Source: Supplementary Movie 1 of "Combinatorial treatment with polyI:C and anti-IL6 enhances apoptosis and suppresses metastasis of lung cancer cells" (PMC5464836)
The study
The authors treat human non-small cell lung cancer cell lines with polyI:C, a synthetic double-stranded RNA that activates the receptor TLR3, alone or with blockers of IL6, STAT3 or JAK2, and test survival, growth, motility and invasion.

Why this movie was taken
It is part of the scratch wound assay. Cells grown overnight in a 96-well plate were scratched with a pin tool, then given polyI:C (10 or 50 µg/mL) or PBS (control), and imaged in an IncuCyte live-cell system. The movie set covers A549 and NCI-H292; neither the file nor its labels say which line or treatment this is. Single panel, greyscale transmitted-light view. No fluorescent marker is described; the blue area in the first frame is probably a software overlay marking the scratch. Field 1.43 x 1.84 mm, scale bar 300 µm. The paper states images every 30 min over 24 h, but the printed clock runs from day 0, 0:00 to day 1, 12:00 (36 h).

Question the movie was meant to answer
How do the cell edges and the width of the scratch behave over time under this condition, for comparison with the other conditions?

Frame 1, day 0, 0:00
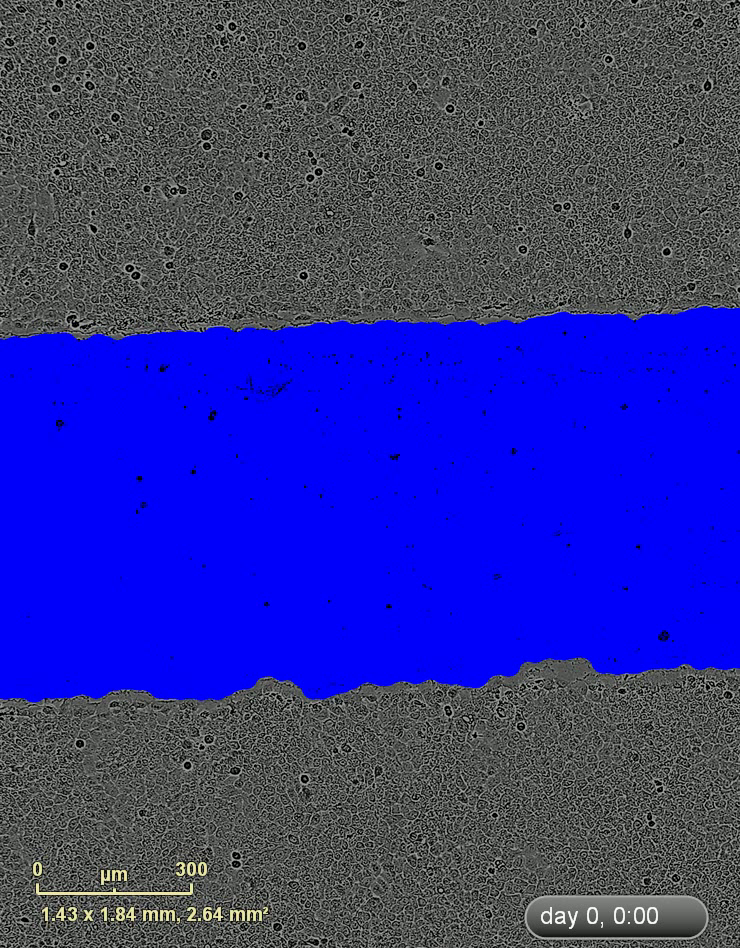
The system is a confluent sheet of human lung cancer cells (A549 or NCI-H292; the file does not say which) that has just lost a strip of its cells to a pin. The cells on each side sit shoulder to shoulder, probably held by cadherin junctions and restrained by contact with their neighbours. In other epithelial sheets, a new free edge releases that restraint: Rac and Arp2/3-driven actin pushes lamellipodia onto the bare surface, integrins grip the matrix, and follower cells are pulled along through their junctions, while division adds cells behind. The experiment asks whether polyI:C, sensed by TLR3, changes this advance, possibly through IL6 acting on JAK2 and STAT3; this file could equally be the PBS control.

At time zero the sheet is densely packed on both sides, with scattered round, dark-outlined cells that may be dividing, dying or loosely attached. The overlay marks a nearly cell-free wound about 700 µm wide, holding only small specks that are probably debris and a few stranded cells. Both margins are fairly straight. Of two bulges on the lower one, the smaller holds cells and probably reflects uneven scraping; the larger is smooth inside, with no cell outlines, so it is probably bare substrate the overlay missed. No cell has demonstrably advanced yet, so this width is the baseline.

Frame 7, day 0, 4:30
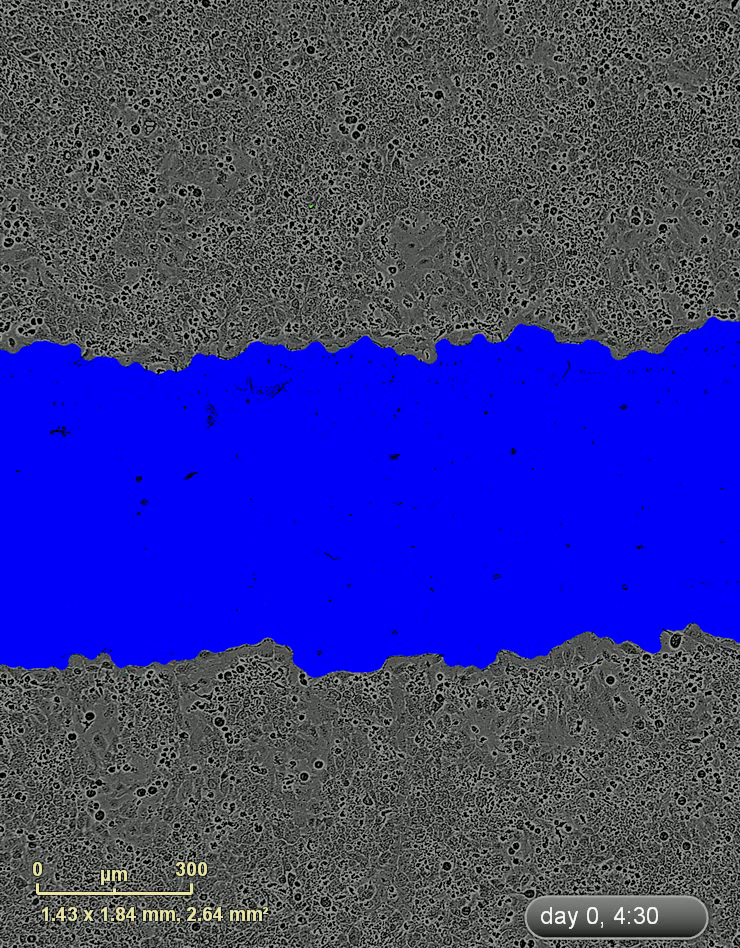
Both margins are now moving into the wound. The gap has narrowed from about 700 to roughly 600 µm, around 11 µm per hour per side, with no pause at the start: closure is fastest in the first 90 minutes and has slowed by 4:30. Specks on the bare surface stay put, so the cells have moved rather than the view. The once fairly straight upper edge now has broad lobes, suggesting that groups of cells advance together, unevenly; actin-driven spreading and crawling is more likely than division so soon.

Some specks were living stranded cells: one round cell in the gap elongates by about 2 h and keeps that shape, and a neighbouring pair flattens at about 3 h. The lower margin reaches and joins another round body.

Behind the edges, the even sheet breaks into many round, strongly outlined cells among flatter, spread patches. In one stretch of the upper sheet such bodies roughly double by 2:15 to 3:00 and are already somewhat fewer at 4:30, so this is a surge rather than a steady loss. Cells may be rounding from stress, death or loosened adhesion, but a focus shift could add contrast. Since the treatment is unknown, none of this can be assigned to TLR3.

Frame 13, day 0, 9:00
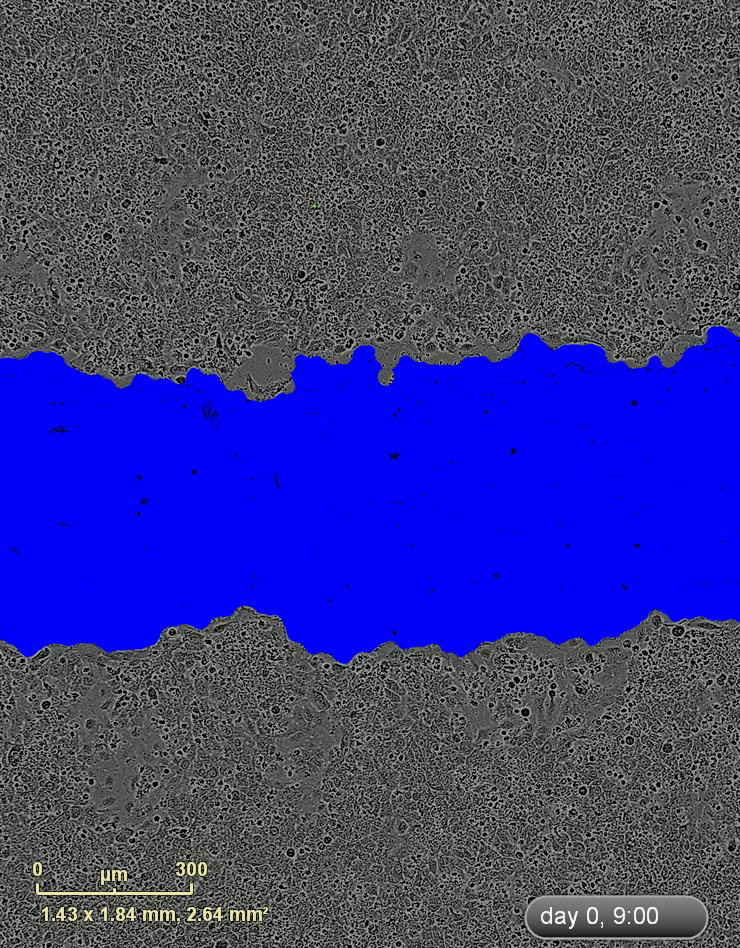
Both margins keep moving as connected sheets, but closure has slowed: the gap falls from about 595 to 530 µm, roughly 7 µm per hour per side, and the lower margin gains more once a smooth lobe on the upper side is discounted. No wave of single cells leaves either edge, so junctions probably still hold leaders to followers.

The lower bulge advances steadily, by some 60 µm, with densely packed cells behind it. It may be led by especially active lamellipodia, or pushed by crowding. The upper lobe, by contrast, appears only at about 8:15, as a hook around a stationary mark, then fills with smooth, featureless area. That is probably the wound overlay absorbing substrate or thinly spread material, not a burst of migration.

The elongated stranded cell pulls into a small dot by 6:00 and stays so, which suggests lost adhesion or death more than a brief mitosis.

Behind the edges, fewer strongly outlined round cells remain and the sheet looks more even, weakening the idea of progressive rounding or mass death.

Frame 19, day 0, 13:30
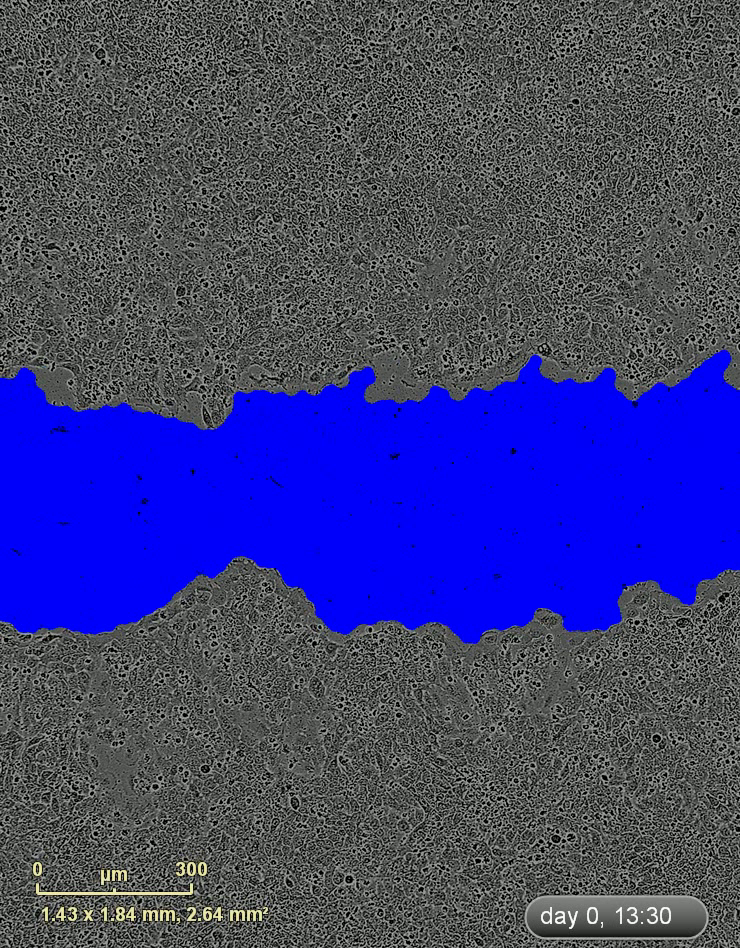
The sheets close faster than in the last interval while staying connected: the gap narrows from about 530 to 425 µm, or 12 µm per hour per side, so the earlier slowing was not a lasting decline. Part of the upper gain is smooth area the overlay has absorbed.

The lower bulge leads. Its tip advances almost 100 µm, against 25 to 60 µm in the troughs beside it, and it sharpens into a broad wedge. Cells stay packed up to its front, with no gaps opening, which fits a cohesive group pulled by its leading cells; crowding pressure or division could also contribute.

On the upper side, textured cells move into much of the smooth lobe, supporting the view that it had been substrate or very thin material. The outcrop appearing at 9:45 is the stranded pair that flattened at about 3 h. The two cells stay where they settled, still spread side by side, while the sheet catches up and surrounds them, so survivors left in the scratch are incorporated rather than swept aside.

Farther back, flat patches shrink and round bodies thin out, so the sheet is probably reknitting. This shows motility, but not which treatment.

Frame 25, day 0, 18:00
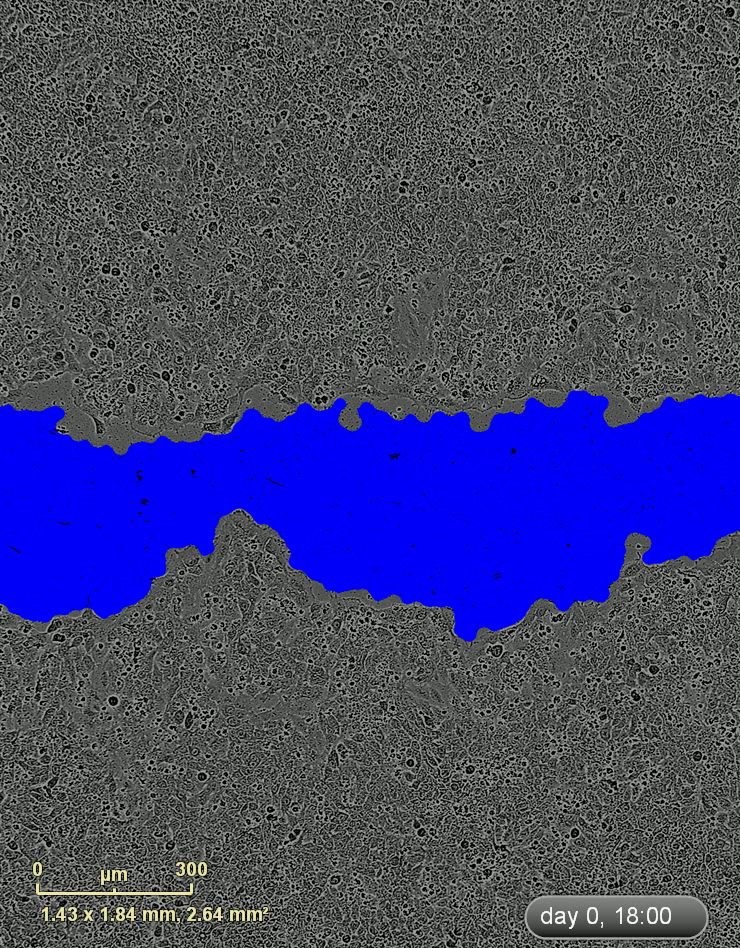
The cells keep closing the wound as joined sheets, but the two sides no longer look alike. The mean gap falls from about 425 to 325 µm by the overlay, and from roughly 445 to 360 µm by visible cells, so closure is about 10 µm per hour per side even without the bare substrate the overlay absorbs.

On the lower side, the wedge's tip gains another 90 µm or so and grows a shoulder, while the deepest trough barely moves. Its cells stay packed to the tip, so this is probably a multicellular finger whose leaders' traction passes through junctions to followers; crowding may add push. Beyond that trough a second packed stretch of the margin advances almost as fast, by about 65 µm, so forward movement is organized in broad groups with lagging ground between them.

The upper gain is overstated in places. Angular, elongated cells now line that front, having crept perhaps 30 µm where the overlay shifts about twice as far. The smooth strip ahead holds unmoved debris, suggesting exposed substrate, although very thin lamellae could be present.

The new knob on the lower margin surrounds an old stationary speck, so it is probably not a protrusion. Scattered dark round bodies in the sheet, some paired, could be dividing or dying cells.

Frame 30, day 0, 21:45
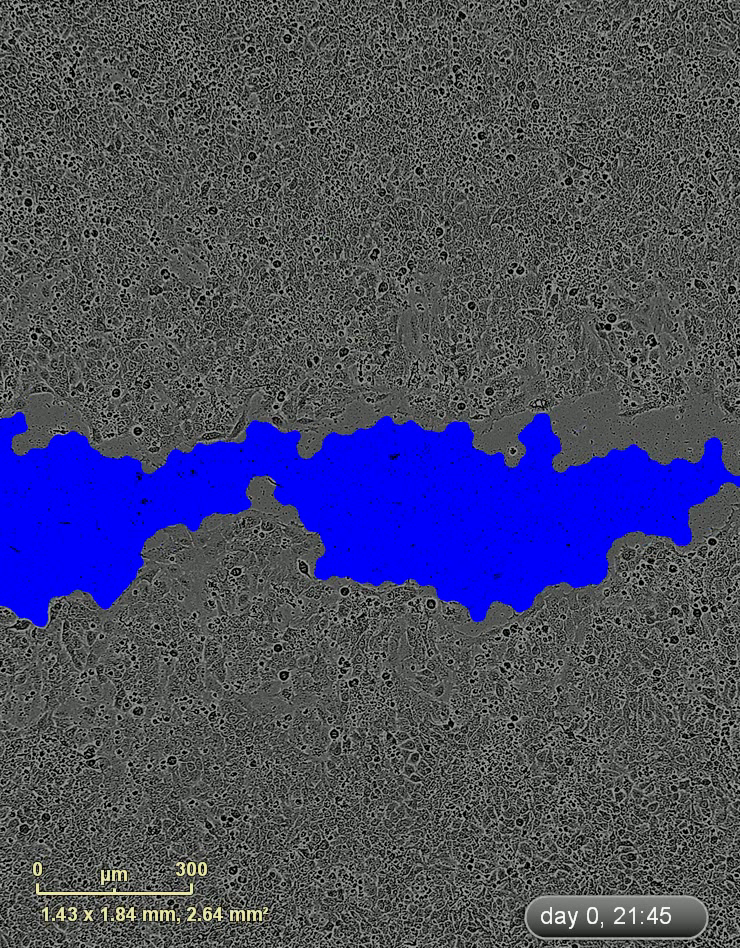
The cells are advancing less than the marked wound suggests. Nominally the gap shrinks from about 325 to 230 µm, as fast as in any earlier interval, but much of that is smooth area absorbed by the overlay. By visible cells it falls from roughly 360 to 300 µm, about 8 µm per hour per side. The upper front, with its angular, spindle-shaped cells, creeps only some 10 to 20 µm along the right half. The strip ahead holds unmoved specks, and lobes there come and go within 45 minutes, too fast for a crawling sheet. Thin lamellae cannot be excluded.

The clearest real advance is on the lower side, where the wedge broadens. Its left flank gains perhaps 65 to 80 µm, covered by broad, flat cells with faint borders rather than the tight packing seen before, while its tip barely moves: the new knob there coincides with an old speck. The flank cells are probably spreading over free substrate, so the wedge now gains ground by enlarging each cell's footprint as well as by carrying cells forward. The deep troughs change little.

Dark round bodies near this front appear and vanish between frames, which suits mitotic rounding, though loosened or dying cells remain possible.

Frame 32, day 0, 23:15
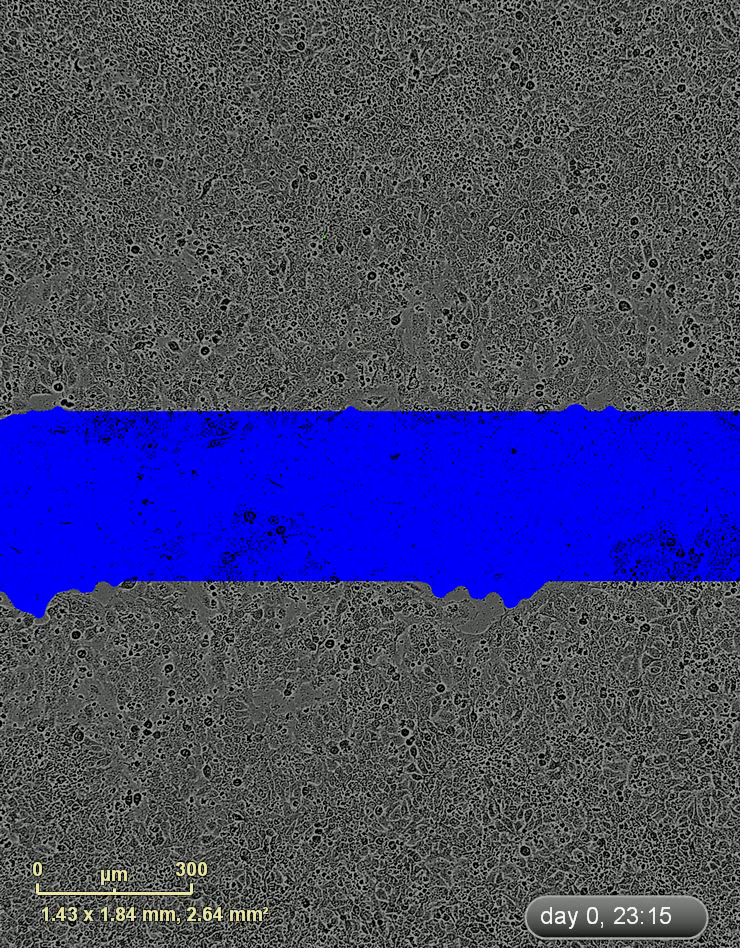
The wound has not reopened: the cells stay close to where they were, and the straight-sided band is the overlay redrawn over parts of both sheets. Cell texture shows through it in the lower wedge, in the lower sheet farther right, and along parts of the upper margin. The wedge's cell front has barely moved in 90 minutes, and the deep troughs beside it remain, so any crawling is within the measurement error. A coordinated retraction, as from lost adhesion or actomyosin contraction, would have withdrawn the wedge, which it does not.

The two fronts have not met. At 22:30 the marked wound briefly closes near the right end, yet only smooth ground with scattered specks lies between the cells there. This strengthens the reading of bare substrate, though very thin lamellae remain possible.

By visible cells, the mean gap is probably near 280 µm, against roughly 300 µm at 21:45. Closure continues to depend mainly on the uneven, cohesive fronts.

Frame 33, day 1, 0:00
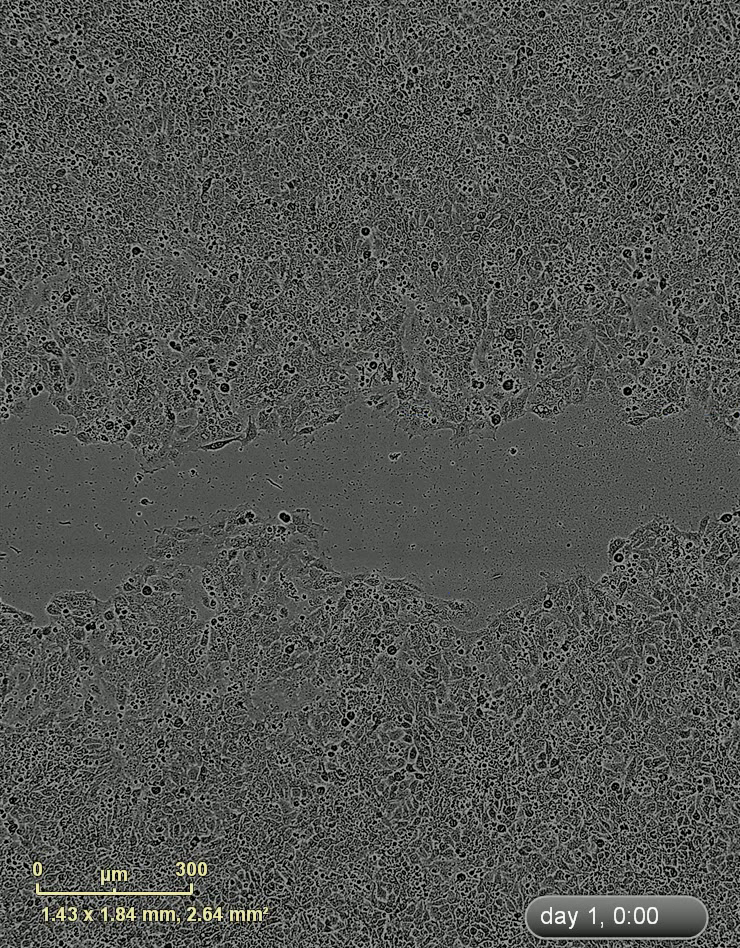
The two sheets have still not met, and with the overlay gone their real edges can be followed. Stationary specks dot the ground between them right up to the cells, so the disputed smooth strip is most likely bare substrate. The mean gap is about 265 µm, close to the 280 µm estimated at 23:15; both fronts moved little in 45 minutes.

Closure is very uneven: about 100 µm separates the wedge from the small cell group reaching toward it, but some 400 µm remains over the deep troughs. The upper front carries angular cells with short pointed extensions and shallow concave arcs between them, suggesting gripping lamellipodia or filopodia with actomyosin tension along the edge. A few spindle-shaped cells lie along that front, so their elongation need not mean travel into the wound.

The wedge, still tightly packed at 18:00, now carries broad flat patches among its textured cells. Its cells have therefore spread as it widened, probably under traction from its edges, which leaves crowding a weaker explanation for its present advance.

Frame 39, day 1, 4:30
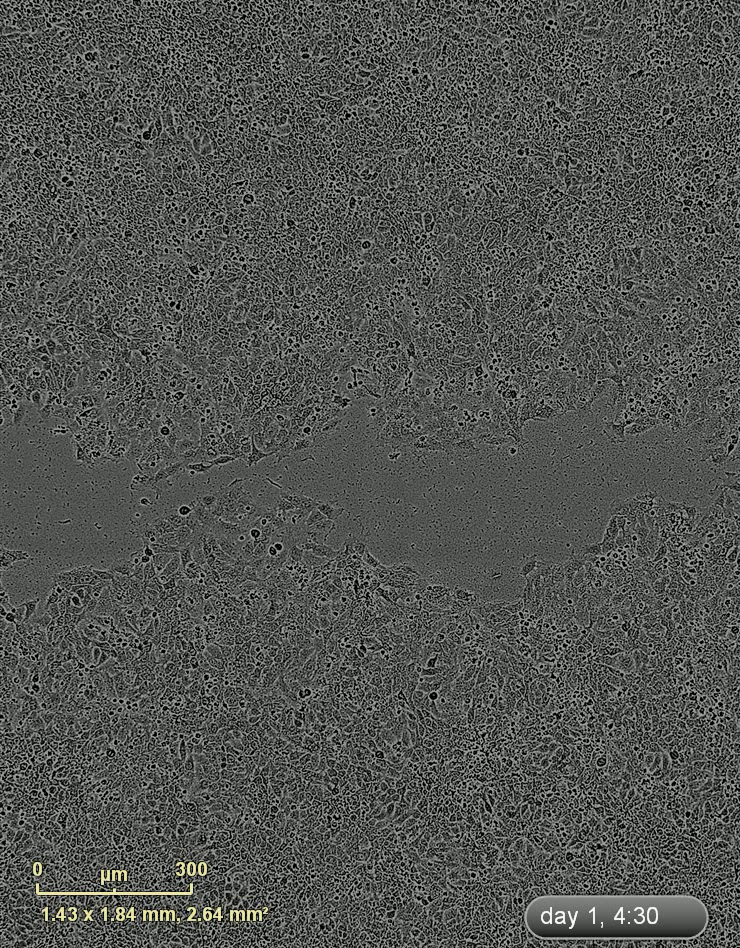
The sheets are still closing the wound as connected groups, and the troughs now contribute. By visible cells the mean gap falls from about 265 to 190 µm, roughly 8 µm per hour per side, so the near-stall around 23:15 was brief.

Both lower troughs gain some 30 to 40 µm, and in the one at the narrower end packed cells advance beside an angular shoulder. Leaders there are probably crawling while junctions draw neighbours along; tension across the concave edge or division behind could add to this.

The wedge's tip advances about 50 to 60 µm. Opposite it, spindle-shaped cells now lie end to end along a nearly straight margin, suggesting shared tension, possibly an actomyosin cable, though nothing here labels actin. Only about 40 µm separates the two, without visible contact. The upper notch at the far end of that margin barely moves.

Dark round bodies on the wedge change places between frames, fitting division or loosened, dying cells.

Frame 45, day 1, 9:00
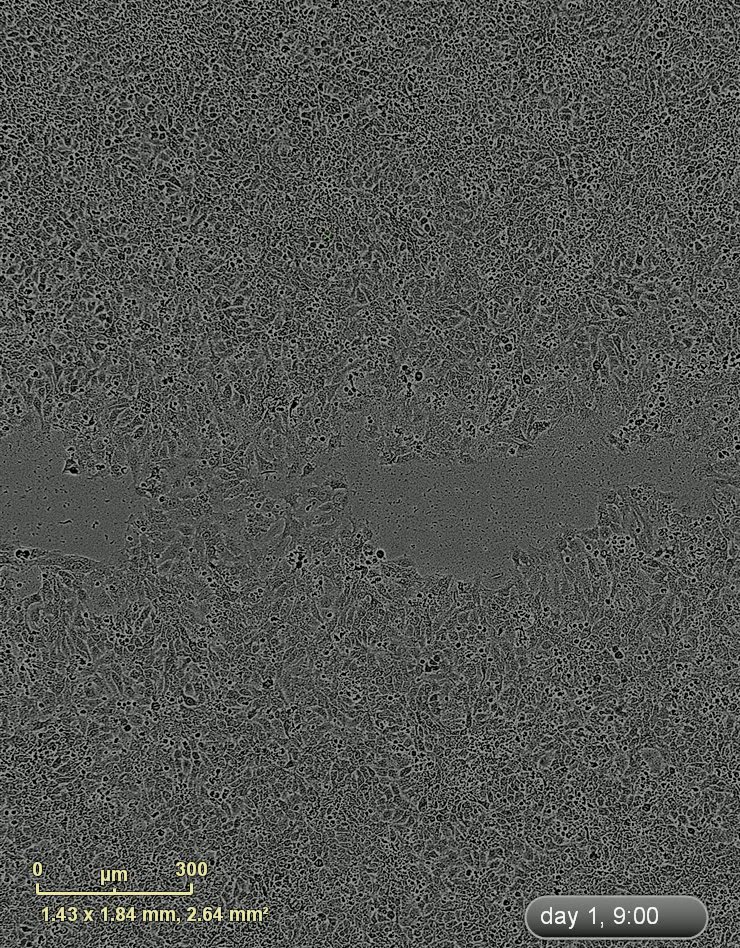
The two sheets have joined: the wedge and the front opposite it now form a cell bridge about 400 µm wide, splitting the wound into two pockets. The slit between them narrows until about 6:00, then fills by 8:15, its last notch on the side of the larger pocket, as in zippering. The aligned spindle-shaped cells are no longer distinct as a margin, and broad, flat cells cover the seam without obvious pile-up. In other epithelia, meeting edges stop protruding and build cadherin junctions; that is likely here, but unlabelled.

The mean gap falls from about 190 to 115 µm, roughly 8 µm per hour per side, with the bridge contributing much of it. The larger pocket's lower trough gains about 30 µm, so crawling continues elsewhere.

In the smaller pocket a second junction forms. A narrow group of elongated cells that entered from beyond the field creeps along the bare ground until its tip meets the packed lower shoulder at about 7:30 to 8:15. Together they make a smooth arc enclosing a little bare ground. The arc is thus built by two groups meeting; its smoothness afterwards may reflect tension across the new contact.

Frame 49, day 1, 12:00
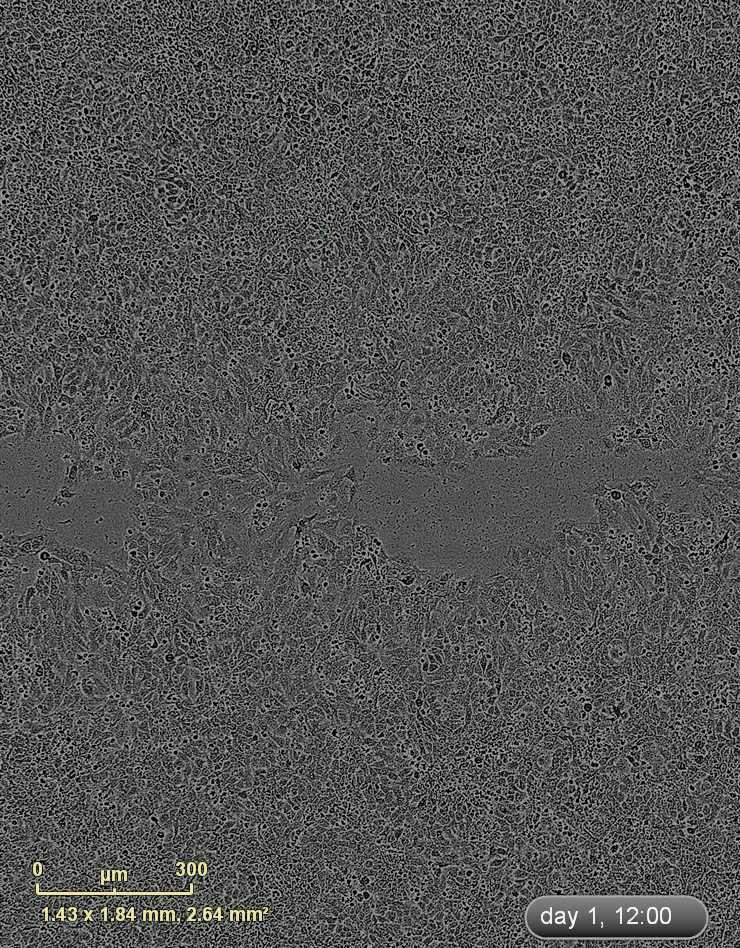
Closure slows but does not stop. By visible cells, the mean gap falls from about 115 to roughly 95 µm, perhaps 3 µm per hour per side, near the measurement error. The larger pocket's broad margins hardly move. Clearer gains are local: cells draw together at its narrow far end, and textured cells move into the bare ground behind the smaller pocket's arc. The arc therefore did not hold followers back, though tension along it remains a guess.

The bridge holds, with no tear at the seam, so adhesion there is probably stable. Its cells look flatter and more elongated, some radiating around a dark, star-shaped cluster, suggesting redistributed tension. Elongated cells also fan toward the larger pocket's lower margin, fitting traction without much net advance. At the upper corner of the smaller pocket, a dark cell group stretches into the open ground.

At 36 h the wound remains open. In two companion movies of similar-looking sheets, scratched to nearly the same width, the sides had joined all along by about 31:30, so these cells are clearly slower. The study's caption says polyI:C slows closure, so this is probably a treated well, but the file does not say so.

